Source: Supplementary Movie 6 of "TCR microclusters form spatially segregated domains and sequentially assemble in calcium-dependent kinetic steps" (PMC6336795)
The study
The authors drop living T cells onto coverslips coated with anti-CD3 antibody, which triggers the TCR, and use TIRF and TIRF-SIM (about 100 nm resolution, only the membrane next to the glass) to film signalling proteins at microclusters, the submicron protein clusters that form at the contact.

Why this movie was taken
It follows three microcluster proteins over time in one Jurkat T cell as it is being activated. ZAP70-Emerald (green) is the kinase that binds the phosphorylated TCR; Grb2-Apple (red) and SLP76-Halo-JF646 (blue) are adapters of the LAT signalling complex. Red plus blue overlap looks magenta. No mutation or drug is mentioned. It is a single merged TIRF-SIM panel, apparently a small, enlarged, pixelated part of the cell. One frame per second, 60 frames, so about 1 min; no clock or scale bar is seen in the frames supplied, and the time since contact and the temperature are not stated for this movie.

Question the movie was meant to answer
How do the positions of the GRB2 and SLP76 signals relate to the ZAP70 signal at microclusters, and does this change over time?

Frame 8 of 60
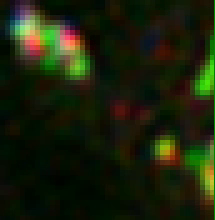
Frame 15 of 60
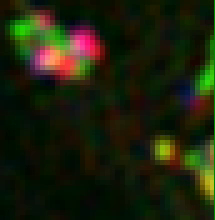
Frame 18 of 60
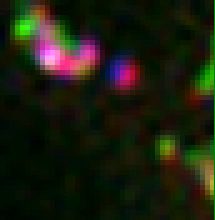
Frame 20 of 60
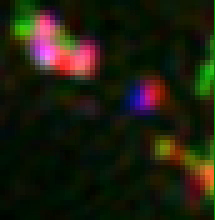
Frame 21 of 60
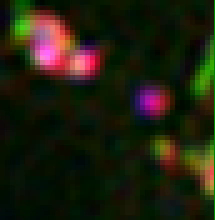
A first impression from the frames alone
One anchored receptor domain repeatedly sheds ZAP70-poor Grb2-SLP76 pieces. Seen: adapters gather over or beside ZAP70, stretch into a ZAP70-poor lobe, neck and separate (clearest at frames 17-18, 22-25, 30-33, 41-43; a further lobe is nearly free at frame 60). ZAP70 stays behind. This is more than static side-by-side domains: one kinase site seems to serve several adapter assemblies in turn. Established: ZAP70 binds phosphorylated receptor, while Grb2 and SLP76 report the LAT complex. Inference: LAT complexes are handed off from receptor by lateral movement. Since adapter also enters at the far end, assembly on site and relay of passing material cannot be told apart.

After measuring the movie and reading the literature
Anchored receptor cluster repeatedly releases signalling adapter pieces
On one fixed patch of the kinase ZAP70 in one cell, six small clumps of the signalling adapters Grb2 and SLP76 came away in a minute and glided off without the kinase; the source paper already reports this detachment and shows one example.

Two tests came out against the stronger reading. If pieces are shed from the ZAP70 chain, its adapter should fall at each release; on average it did not. And the event did not repeat above chance in the 3 other movies I opened, though the automatic rule misses 2 of 6 known cases. Photoconversion of LAT, or blocking ZAP70 or actin, cannot be tested here.

What is seen is nevertheless clear. On antibody-coated glass the receptor is held in place and ZAP70 marks it. In this crop one ZAP70 chain stays within about one 82 nm block for a minute (scale inferred). A kymograph shows repeated slanted Grb2/SLP76 streaks leaving vertical ZAP70 bands. I followed six pieces by hand at 105-220 nm/s, all toward the right or lower right; four of the six are recovered automatically. Averaging 23 images of free pieces gives clear Grb2 and no ZAP70 peak above its surround. Each piece carries roughly a tenth of the chain's adapter. A one-block offset between red and blue cannot explain travel of more than a micron.

The cause is untested. Inward actin flow is my first choice and the authors', although all six pieces are faster than a published Jurkat flow of 85-95 nm/s, and actin was not imaged. Where the pieces were made is open. SLP76 rises twice at the outer border of the chain, around frames 6-9 and 46, and chain SLP76 then climbs; it tends to be higher, not lower, after a release. A SLP76 band also creeps inward. A relay of incoming material is therefore at least as likely as assembly on the spot. Handing over from receptor to LAT domain, or one kinase site serving several assemblies, is not shown. Vesicles moving between ZAP70 clusters, shown by the same group, are a weaker rival.

The core result is in the source paper. The Movie 6 legend and Discussion report detachment from ZAP70, and say most clusters stay put. Supplementary Figure 5 shows one piece, matching frames 18-20; Figure 1 shows only static side-by-side domains. A review describes intermediates leaving immobilised receptors. What remains is a count, speeds and sizes from one patch in one cell, so I score it low.

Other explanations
1. Relay: adapter enters at the outer end, crosses the ZAP70 chain and leaves at the inner end; about 50%, compatible with actin pulling. For: SLP76 in the outer border strip rises twice, to 39 at f6-9 and 30 at f46, against 2-10 in most of f29-43; chain SLP76 rises afterward or alongside (about 11-12k at f36-44 to 15.5k at f52); mean chain SLP76 goes up, not down, at releases; a SLP76 band creeps inward to about 1.6 µm by f31. Against: the Grb2 rise at f8-21 is not matched by continued SLP76 at the border, so local assembly also remains possible.
2. LAT/VAMP7 vesicles on microtubules; about 15%. For: the same group shows directed vesicle movement between stable ZAP70 clusters, slowing on them. Against: one general direction, necking from the chain, bright Grb2 and SLP76; no vesicle marker.
3. Unrelated passing objects; about 8%. Six of six tracks start touching the chain, but I chose the tracks by hand, and the failed mass-loss test keeps this open.
4. Optical artefact; about 2%. A lag of about 1 block cannot give over 1 µm of travel, and green is absent, not displaced.

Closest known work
Nearest: PMC6336795 (the source, opened): same movie, same detachment, same proposed actin pulling. Left as new: only the count of six from one patch, speeds, piece sizes and absence of ZAP70 in them.
PMC4923147 (opened): review; on immobilised anti-CD3 the TCR stays fixed while distal intermediates dissociate and move, SLP76 to a perinuclear structure. Differs: no serial release from one patch.
PMC5964120 (opened): VAMP7 vesicles, proposed to carry LAT, move between ZAP70 clusters on microtubules. Differs: vesicle marker.
PMC6624021 (passages opened; abstract): LAT condensates move with actin.
PMC9718779 (opened): single binding events trigger self-limiting LAT condensates; passages read describe no serial release.
PMC5778112 (opened): actin flow rates.
PMC2173577 and PMC1592767, recalled from memory, were not available: untested leads.

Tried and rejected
Tests the claim needs. (a) Chain loses adapter at release: run, came out against. (b) Repeats in other movies: run, no better than mirrored controls. (c) Origin of pieces, by photoconverted LAT: cannot be run here. (d) ZAP70 kinase or actin inhibition: no such movie.
Failed methods: the directed-motion tracker did not discriminate (27 of 600 tracks in Movie 3, 37 of 882 in Movie 1). A strict filter gave zero in Movie 6, failing its positive control because green background was not subtracted; discarded. Red/blue order in pieces not read as biology.

